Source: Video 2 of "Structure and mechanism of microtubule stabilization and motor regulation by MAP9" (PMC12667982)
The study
The authors use purified proteins, cryo-electron microscopy, simulations and cultured neurons to ask how MAP9 binds microtubules and what it does to microtubule dynamics and to motor proteins.

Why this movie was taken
It belongs to the test-tube assays of microtubule dynamics; no cells are present. Stabilised GMP-CPP microtubule seeds (not shown) are fixed to the glass by biotin-streptavidin. Pig brain tubulin, a small fraction of it labelled with Cy5, is added with GTP at 22 °C and imaged by TIRF microscopy. Red shows tubulin; the diffuse red background is unpolymerised tubulin in solution. MAP9 itself is not shown. Left panel: without MAP9. Right panel: with MAP9 (human protein; the methods give 300 nM). There are 100 frames, 5 s apart; the printed clock runs from 00:00 to 08:15 (min:s). Camera pixel size is 160 nm, but the file may have been resized. The length of the yellow scale bar is not stated.

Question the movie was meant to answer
Do the growth and shortening of microtubules differ between the two conditions, and if so, how?

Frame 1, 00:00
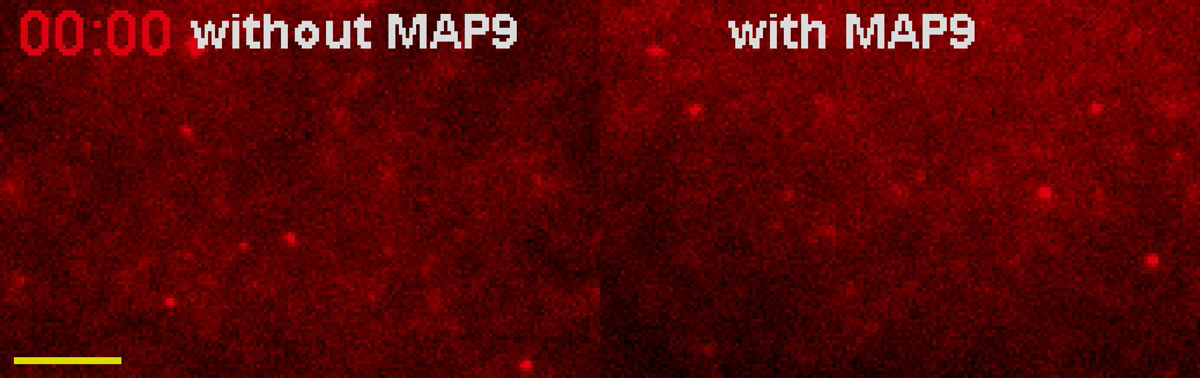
This is dynamic instability reduced to its parts: αβ-tubulin, GTP and stabilised seeds. Tubulin dimers carrying GTP add to the seed ends, where protofilaments lengthen side by side. Once incorporated, the dimers hydrolyse their GTP, leaving a strained GDP lattice held together by a cap of newly added, GTP-rich subunits. If the cap is lost, a catastrophe follows: protofilaments peel outward and the polymer shortens, usually back to the seed, because GMP-CPP is hydrolysed so slowly that the seed itself stays stable. Plus ends normally grow faster and undergo catastrophe more often than minus ends. A lattice-binding protein such as MAP9 could change how fast dimers add, how often the cap fails, how fast the polymer shortens or how often it is rescued; comparing the two panels tests these possibilities.

At 00:00 both reactions consist almost entirely of free tubulin, seen as a diffuse haze with no filament standing out from it. The seeds are not displayed, so nucleation sites cannot be located. The few compact spots in both panels could be tubulin aggregates, dimers stuck to the glass or extensions too short to resolve; only elongation from them would tell. So far nothing separates the conditions, since the uneven haze probably reflects illumination.

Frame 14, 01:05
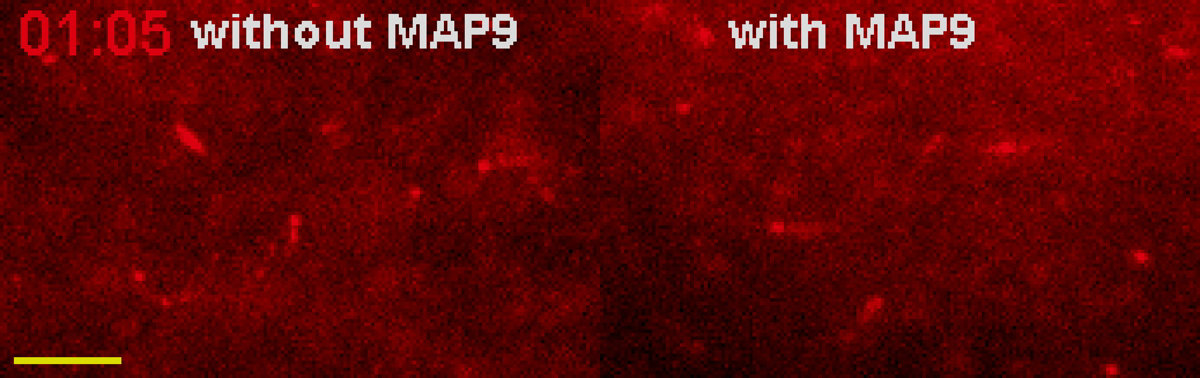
Tubulin has begun to polymerise in both reactions, so assembly does not depend on MAP9. Without MAP9, a spot present at the start lengthens at its lower end into a short rod, mostly within the first 45 s, then changes little. A second, central spot starts to extend upward after about 00:30 and is clearly a rod by 00:55; a faint filament is also visible farther right at 01:05. With MAP9, a microtubule grows leftward from a compact spot to about half the scale bar, with much of the gain after 00:45, and a brighter patch of tubulin now marks its leading end. Several shorter ones appear. These staggered starts probably reflect the slow step of building a growth-competent end on each seed before GTP-tubulin adds steadily.

This partly settles the earlier spots: some were growth sites, whereas others vanished or stayed compact, as expected of aggregates or stuck tubulin. The dim extensions may carry few labelled dimers or tilt out of the evanescent field, making their tips uncertain. No clear catastrophe is visible, and with so few short polymers, a MAP9 effect on growth cannot yet be judged.

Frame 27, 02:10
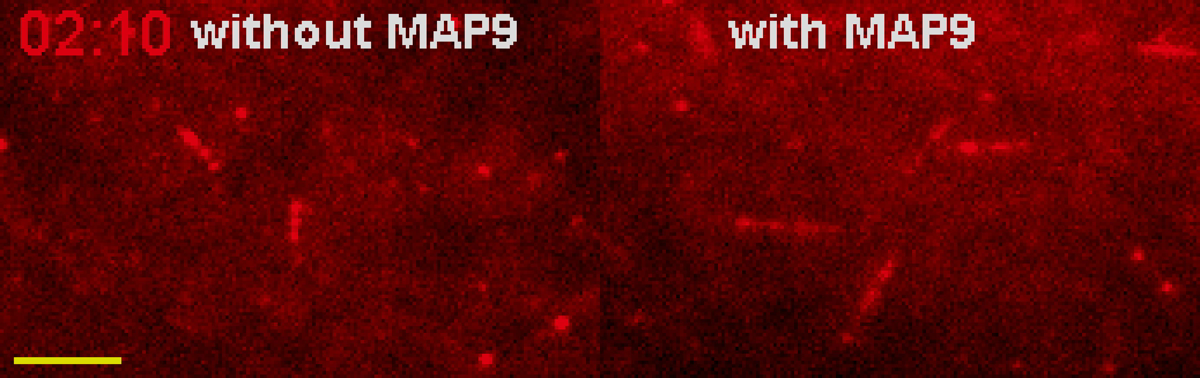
Tubulin is still adding in both reactions, but the gain in polymer is now larger with MAP9. There, the horizontal microtubule keeps growing at its left end, by about a third of the scale bar, while its right end gains only about a tenth, so it now spans roughly one scale bar. The bright patch that marked its leading end at 01:05 stays where it was while new lattice forms beyond it, as expected when dimers enter only at the tip and stay fixed. One fast and one slow end fits plus and minus ends, though polarity is not marked. The lower microtubule lengthens markedly, and the oblique, upper and right-edge ones lengthen too.

Without MAP9, the two clear microtubules gain less. The oblique one extends slightly at its lower end before stalling, and from about 01:40 a separate compact spot lies just beyond that end, with a dim gap between them. It may be a new growth site or tubulin stuck near the tip. The central one gains about a seventh of the scale bar. The faint filament noted at 01:05 is gone by 01:15, so it may have been a loosely attached polymer; a catastrophe is also possible.

MAP9 could be speeding net dimer addition, perhaps by slowing tubulin loss from tips, or helping seeds start growing earlier. No clear catastrophe is resolved with MAP9; a brief faint extension of the upper microtubule at 01:50 is too abrupt to interpret.

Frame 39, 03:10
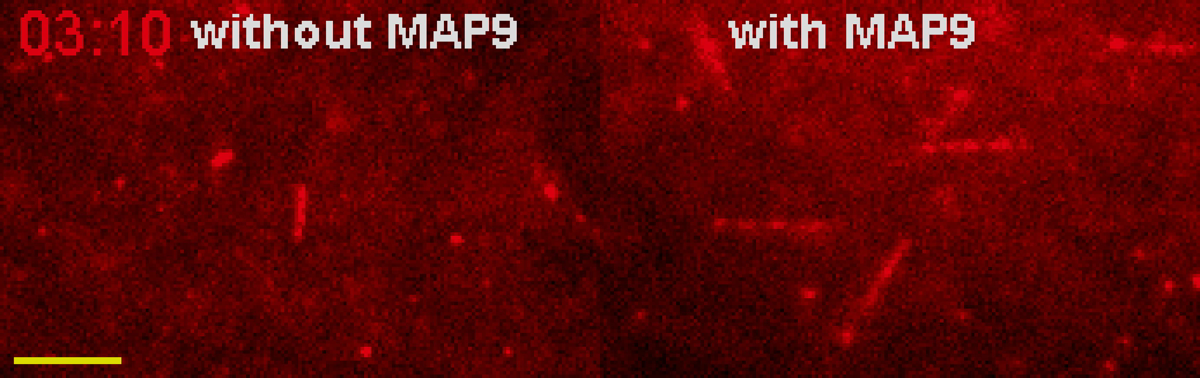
Without MAP9, the first oblique microtubule loses all its visible polymer. It is intact at 02:25 and gone along its whole length by 02:30: almost half a scale bar in 5 s, after minutes of slow growth. That fits a catastrophe, in which the cap fails and the GDP lattice peels apart, although detachment of the whole polymer could look the same and the seed is not shown. The spot that remains is not a remnant of its shaft. It is the separate spot that appeared beyond the tip at about 01:40, and from about 02:45 it extends upward at a different angle, so a second microtubule, here called the oblique stub, is growing from its own site. The central microtubule keeps adding tubulin slowly at its upper end.

With MAP9, most microtubules grow: the upper horizontal and right-edge ones extend leftward, the lower one upward, and the upper-left one downward. The long horizontal one extends its left end, most visibly late. The oblique one loses its faint lower segment by 02:20, which could be shortening or tilting out of the evanescent field, yet its upper end advances. MAP9 may favour net addition or protect tips, but one probable catastrophe cannot establish a frequency difference.

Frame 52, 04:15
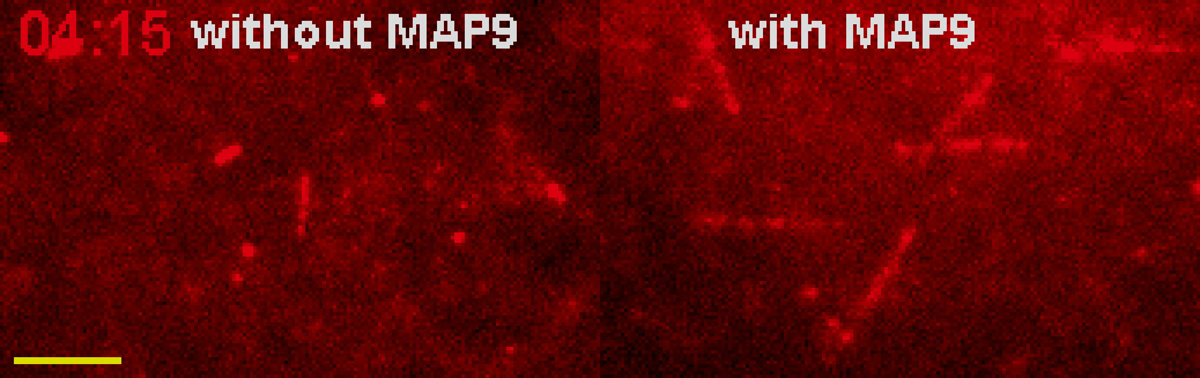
Without MAP9, tubulin addition stays slow but is steady. The oblique stub lengthens at its upper end by about a tenth of the scale bar, and the central microtubule gains slightly more at its upper end. Near the right edge, a spot that appeared at about 02:50 and stayed fixed becomes a short rod by 04:15, extending gradually at its lower end, so it is probably a late-starting seed. Another short polymer, partly hidden by the printed clock, also lengthens. At the place where the first oblique microtubule began, a spot appears at about 03:25 and is gone by 04:15; it may be a restart that failed, or a passing aggregate. Other compact spots do not elongate.

With MAP9, several ends advance by about a fifth to a quarter of the scale bar: the left ends of both central horizontal microtubules, the upper end of the oblique one and the lower end of the upper-left one. Their opposite ends move little where visible, consistent with faster plus-end growth. In both reactions, then, growth runs mainly from one end, but the leading ends move about twice as far with MAP9. The lower microtubule's base fades and returns, more like tilting than depolymerisation. No clear catastrophe occurs. MAP9 therefore appears to speed net tip advance; faster addition and slower tip loss remain indistinguishable.

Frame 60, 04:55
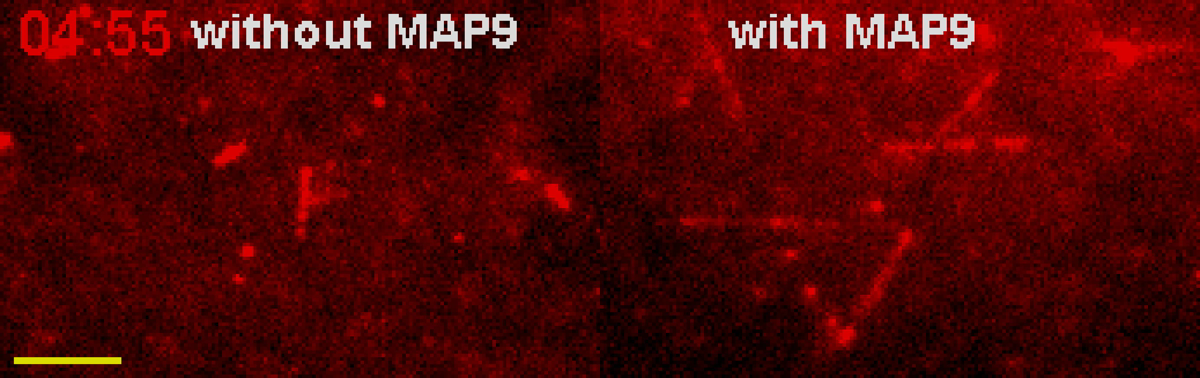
Tubulin keeps adding in both reactions, and the sustained difference is still net growth at particular ends. With MAP9, the left ends of both central horizontal microtubules advance by roughly a seventh of the scale bar, in small steps consistent with continued dimer addition, and the lower end of the upper-left one advances at least as far. The oblique one gains only slightly, and the upper end of the lower one has stalled without shrinking. That pause could mean dimer gain and loss are balanced while the cap survives. The long horizontal microtubule's faint rightward extension appears only at 04:55, too suddenly for its earlier pace; a tilted segment settling into the evanescent field is more likely than a growth burst.

Without MAP9, the short rod near the right edge continues to lengthen at its lower end, confirming a late-starting seed. The central microtubule and oblique stub gain little. No catastrophe is visible in either reaction, so this interval supports faster net assembly with MAP9 but does not test catastrophe protection.

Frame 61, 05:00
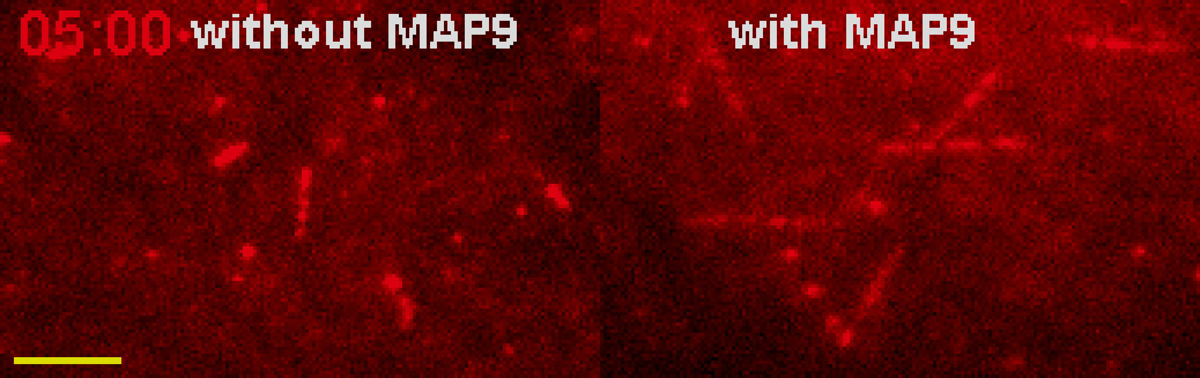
With MAP9, the lower microtubule abruptly loses the outermost part of its stalled upper end, about a sixth of a scale bar in 5 s. Both the bright tip and the shaft just below it are gone, and the rest ends sharply, so the polymer itself has probably shortened: the cap may have failed at that end, with loss so far confined to the tip. A stuck tubulin body leaving or a tilting tip could look similar, and one frame cannot show whether the loss will continue. The long horizontal microtubule's faint rightward extension is gone again, which fits a tilting segment or passing polymer better than growth, although rapid shortening cannot be excluded. The other established microtubules keep nearly the same lengths, since 5 s is too short for steady tubulin addition to show.

Without MAP9, a compact spot with a short rod beside it, together nearly half a scale bar long, appears where almost nothing was visible before. The microtubules here have taken minutes to gain less, so dimer-by-dimer growth cannot explain it. A preformed polymer or tubulin aggregate probably drifted down into the evanescent field, and whether it stays or elongates will be the test.

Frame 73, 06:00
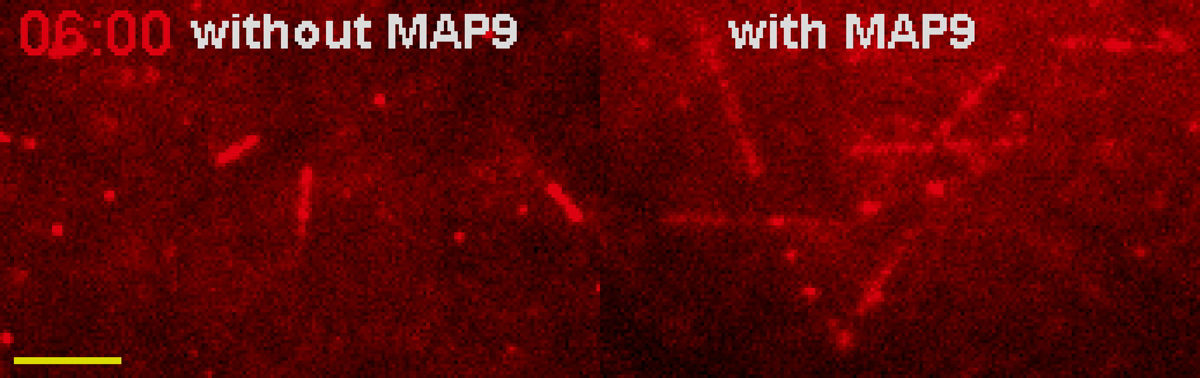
The lower microtubule with MAP9 recovers from its loss at 05:00. Its shortened end holds for about 40 s, with the lost segment at background level, then new dimmer lattice reaches the old tip position by 06:00. A stall, a fast loss of about a sixth of a scale bar, a pause and regrowth fit a short catastrophe that was rescued, although a temporarily tilted tip is possible. Elsewhere tubulin keeps adding with MAP9: the upper-left microtubule's lower end and the left end of the upper central one each advance by about a third of the scale bar, and the left end of the lower central one by about a fifth.

Without MAP9, the late-starting rod near the right edge lengthens steadily at its lower end by nearly a fifth of the bar, while the oblique stub gains about a tenth and the central microtubule barely changes. Unaided tubulin can therefore approach the slowest MAP9 ends, so MAP9 may act partly by keeping more ends growing fast. The spot-and-rod pair from 05:00 is gone by 05:10, supporting a passing polymer or aggregate. No microtubule is lost in either reaction.

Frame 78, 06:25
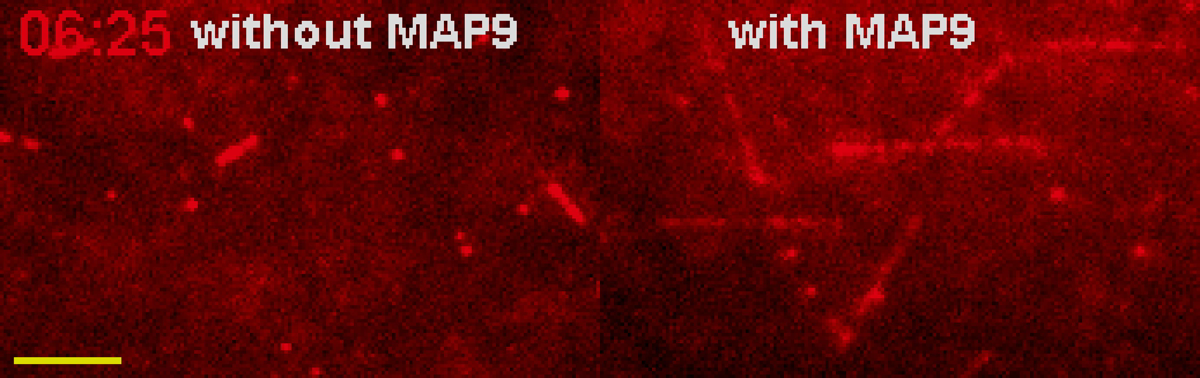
Without MAP9, the central microtubule undergoes the clearest catastrophe so far. Nearly three-quarters of a scale bar long at 06:00, it has lost its slowly growing upper end by 06:05, leaving a short lower segment; only a faint spot remains at 06:10, and nothing by 06:15. Polymer that took minutes to build is therefore lost in about 10 s, as expected when the cap fails and GDP protofilaments peel apart. Passing through a shorter intermediate argues against simple detachment, and a surviving seed would be invisible here. No regrowth follows by 06:25. Meanwhile a spot appears and persists where the first oblique microtubule began, so that seed may be starting again after about three and a half minutes. The oblique stub and right-edge rod barely change.

With MAP9, all the main microtubules persist. The left end of the upper central one advances by about a sixth of the scale bar, and others gain less; the right-edge one's apparent leftward extension at 06:25 is too sudden to trust. Without MAP9 two microtubules have now been lost completely, against one brief, recovered shortening among more and longer polymers with it. That favours cap protection or rescue by MAP9, though the numbers are small.

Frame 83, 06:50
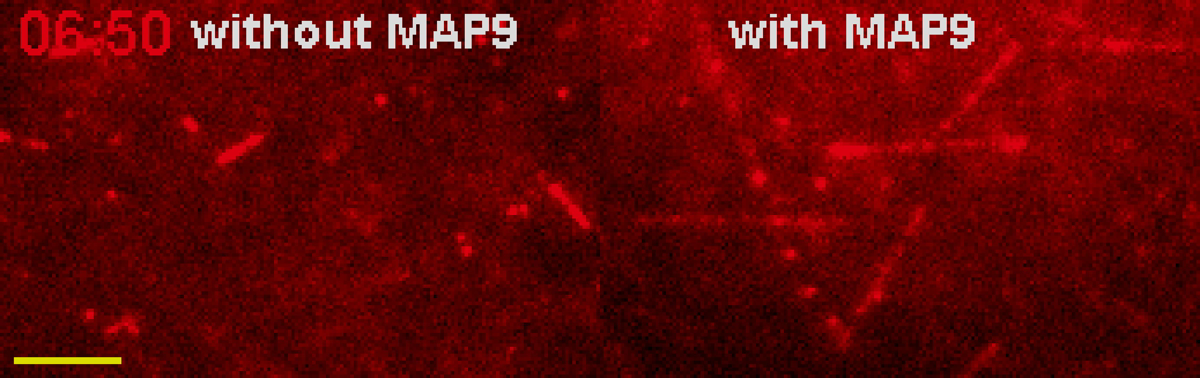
Tubulin addition continues slowly on the surviving microtubules in both reactions, with no clear catastrophe. With MAP9, the lower central horizontal microtubule's left end advances by about a sixth of the scale bar, close to its earlier pace, and the lower oblique one's upper end gains about a tenth, so the end that shortened at 05:00 is again adding dimers. The upper central one's left end has nearly stopped. The upper-left microtubule also barely advances, and by 06:50 its shaft is faint and broken above a bright spot near its former tip. Loss of the shaft before the tip fits tilting out of the evanescent field better than end-on depolymerisation, but a severed or shrinking polymer is possible.

Without MAP9, the oblique stub and right-edge rod lengthen only slightly. The spot at the first oblique microtubule's origin has become a short rod along its original line, so the same seed has probably begun a second round of growth. The central microtubule has not regrown 35 s after its loss. Bright bodies that appear and vanish within a frame or two are probably drifting tubulin aggregates. The contrast remains longer, persistent polymer with MAP9, but this interval adds little evidence for cap protection.

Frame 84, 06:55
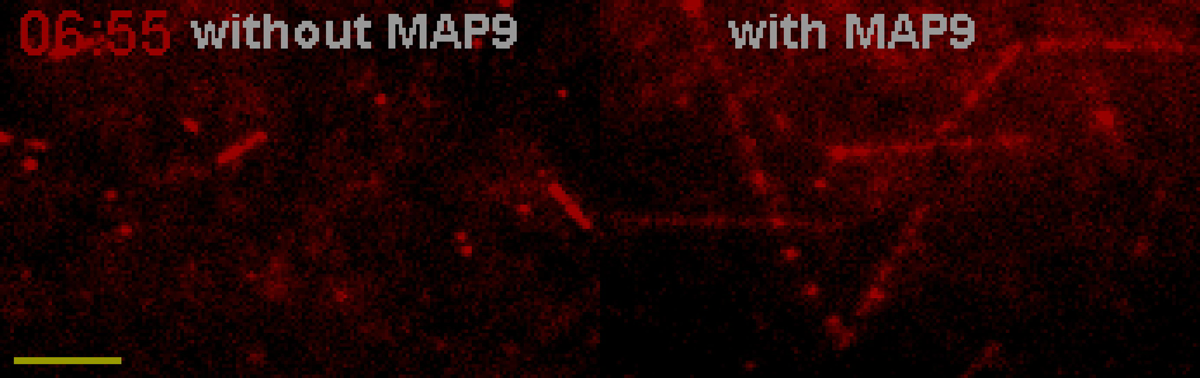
Five seconds adds little polymer, but this frame helps settle the fate of the upper-left microtubule with MAP9. Its shaft is again traceable as a faint, interrupted line down to the bright spot near its lower end, along the same path as before. A depolymerised shaft could hardly be rebuilt that far in 5 s at the growth rates seen here, so the break at 06:50 was most likely a segment tilting out of the evanescent field, and severing or catastrophe now looks unlikely.

The lower central horizontal microtubule can be followed slightly farther left, and the right-edge one nearly meets the oblique one's upper end. Both gains exceed their usual pace, so faint existing segments probably became easier to see. Without MAP9, the two rods hold their lengths and the lost central microtubule has not regrown. The whole image, labels included, is dimmer, so the weaker signal does not mean tubulin loss.

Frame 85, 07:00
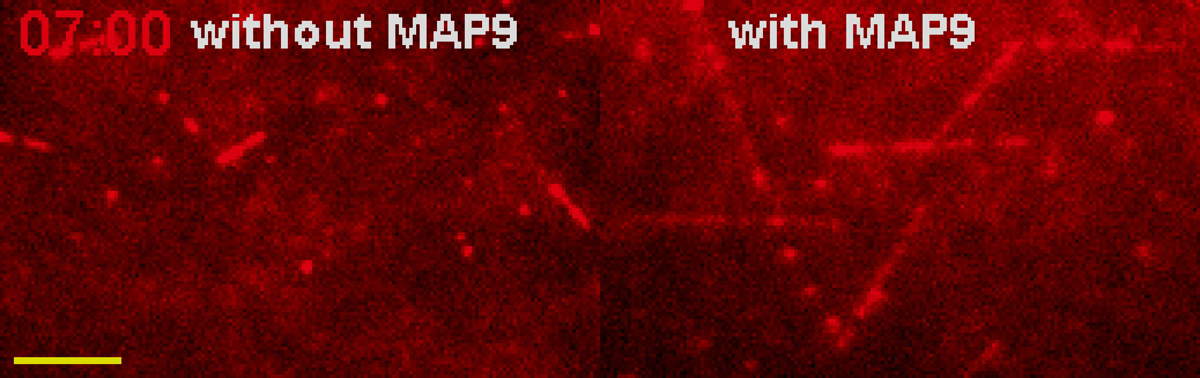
Neither reaction shows a resolvable gain or loss of polymer over these 5 s. The overall signal has recovered along with the labels, confirming that the dimming at 06:55 was not tubulin loss.

With MAP9, the upper-left microtubule is again traceable down to the spot near its lower end, as a faint but more continuous line. This further supports an intact shaft that had tilted out of the evanescent field. The two central horizontal microtubules and the oblique and lower ones keep their ends, with gaps that probably reflect sparse labelling or tilt.

Without MAP9, the oblique stub and right-edge rod hold their lengths, as does the short rod at the first oblique microtubule's origin. The lost central microtubule has not visibly regrown after 45 s; a compact spot now in that region is probably a drifting aggregate, since it does not match the spot seen 5 s earlier. The short rod near the left edge is a seeded-looking polymer: it began as a spot at about 05:30 and has lengthened slowly since, next to a spot that stays fixed. The interval does not test cap protection.

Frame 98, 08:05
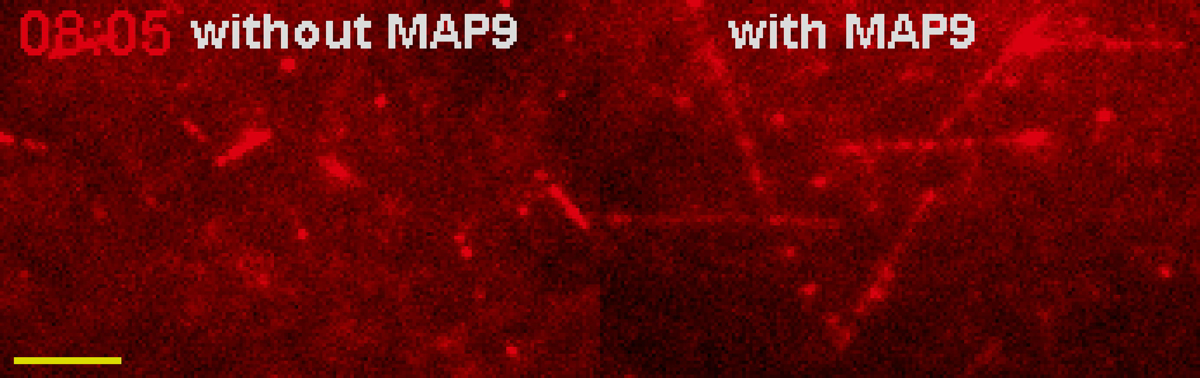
Tubulin assembly has slowed at several ends but not all, and no microtubule clearly undergoes catastrophe. With MAP9, the lower oblique microtubule's upper end advances by about a fifth to a quarter of the scale bar, close to its earlier pace. The lower central horizontal one's left end reaches the edge of the panel, so further growth there would go unseen. The oblique one now meets the right-edge one, while the upper horizontal one has stalled at its left end. The upper-left shaft is again nearly continuous after the bright spot near its tip has gone, supporting an intact polymer rather than severing or depolymerisation.

Without MAP9, the restarted first oblique microtubule lengthens along its old line until about 07:25 and then stalls. A compact spot reappears at the base of the lost central microtubule at about 07:50 and stays, about 95 s after the loss, so that seed may be starting again too; it is still too short to tell. A separate blurred rod some distance above it appears only at 08:05, too abruptly for growth, and is probably a drifting polymer or aggregate. The right-edge rod has stopped growing. Bright patches on the MAP9 filaments are likewise too sudden to count as growth. The longest polymers remain those with MAP9, but cap protection gains no direct test.

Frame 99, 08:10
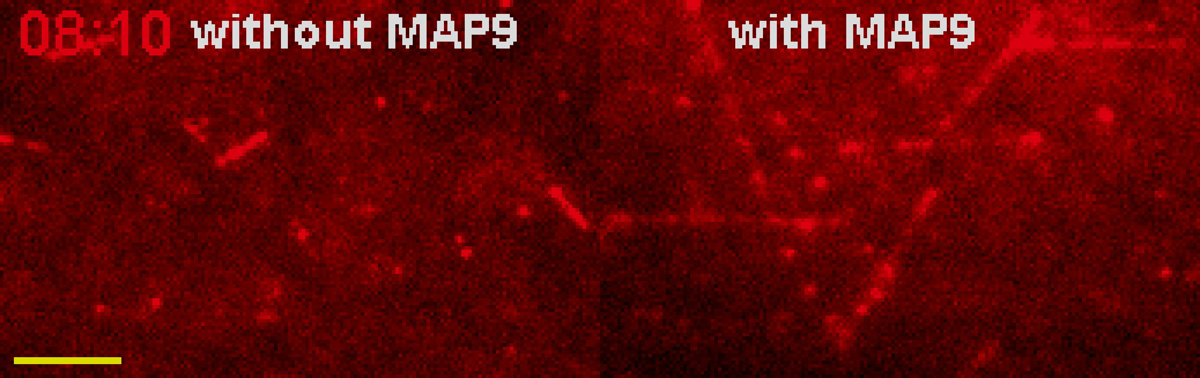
Over these 5 s, neither reaction shows measurable tubulin addition or a clear catastrophe. Without MAP9, the blurred rod near the lost central microtubule is gone. It appeared and vanished within about 10 s, away from the old base, which fits a polymer or aggregate drifting through the evanescent field. The compact spot at that base persists, so a restart from the same seed remains possible. The oblique stub loses the thick bright patch along its upper half but keeps both ends, so a passing body probably left it without the lattice shortening. The restarted rod beside it, the right-edge rod and the left-edge polymer all persist.

With MAP9, the upper central horizontal microtubule is now faint and interrupted, but signal remains near its left end, in a middle segment and near its right end. Depolymerisation from a tip would remove an end first, so tilt or weak labelling is more likely, though severing cannot be excluded in one frame. The upper-left shaft has also faded again, while the lower horizontal and both oblique microtubules keep their extents. The longest polymers are still those with MAP9.

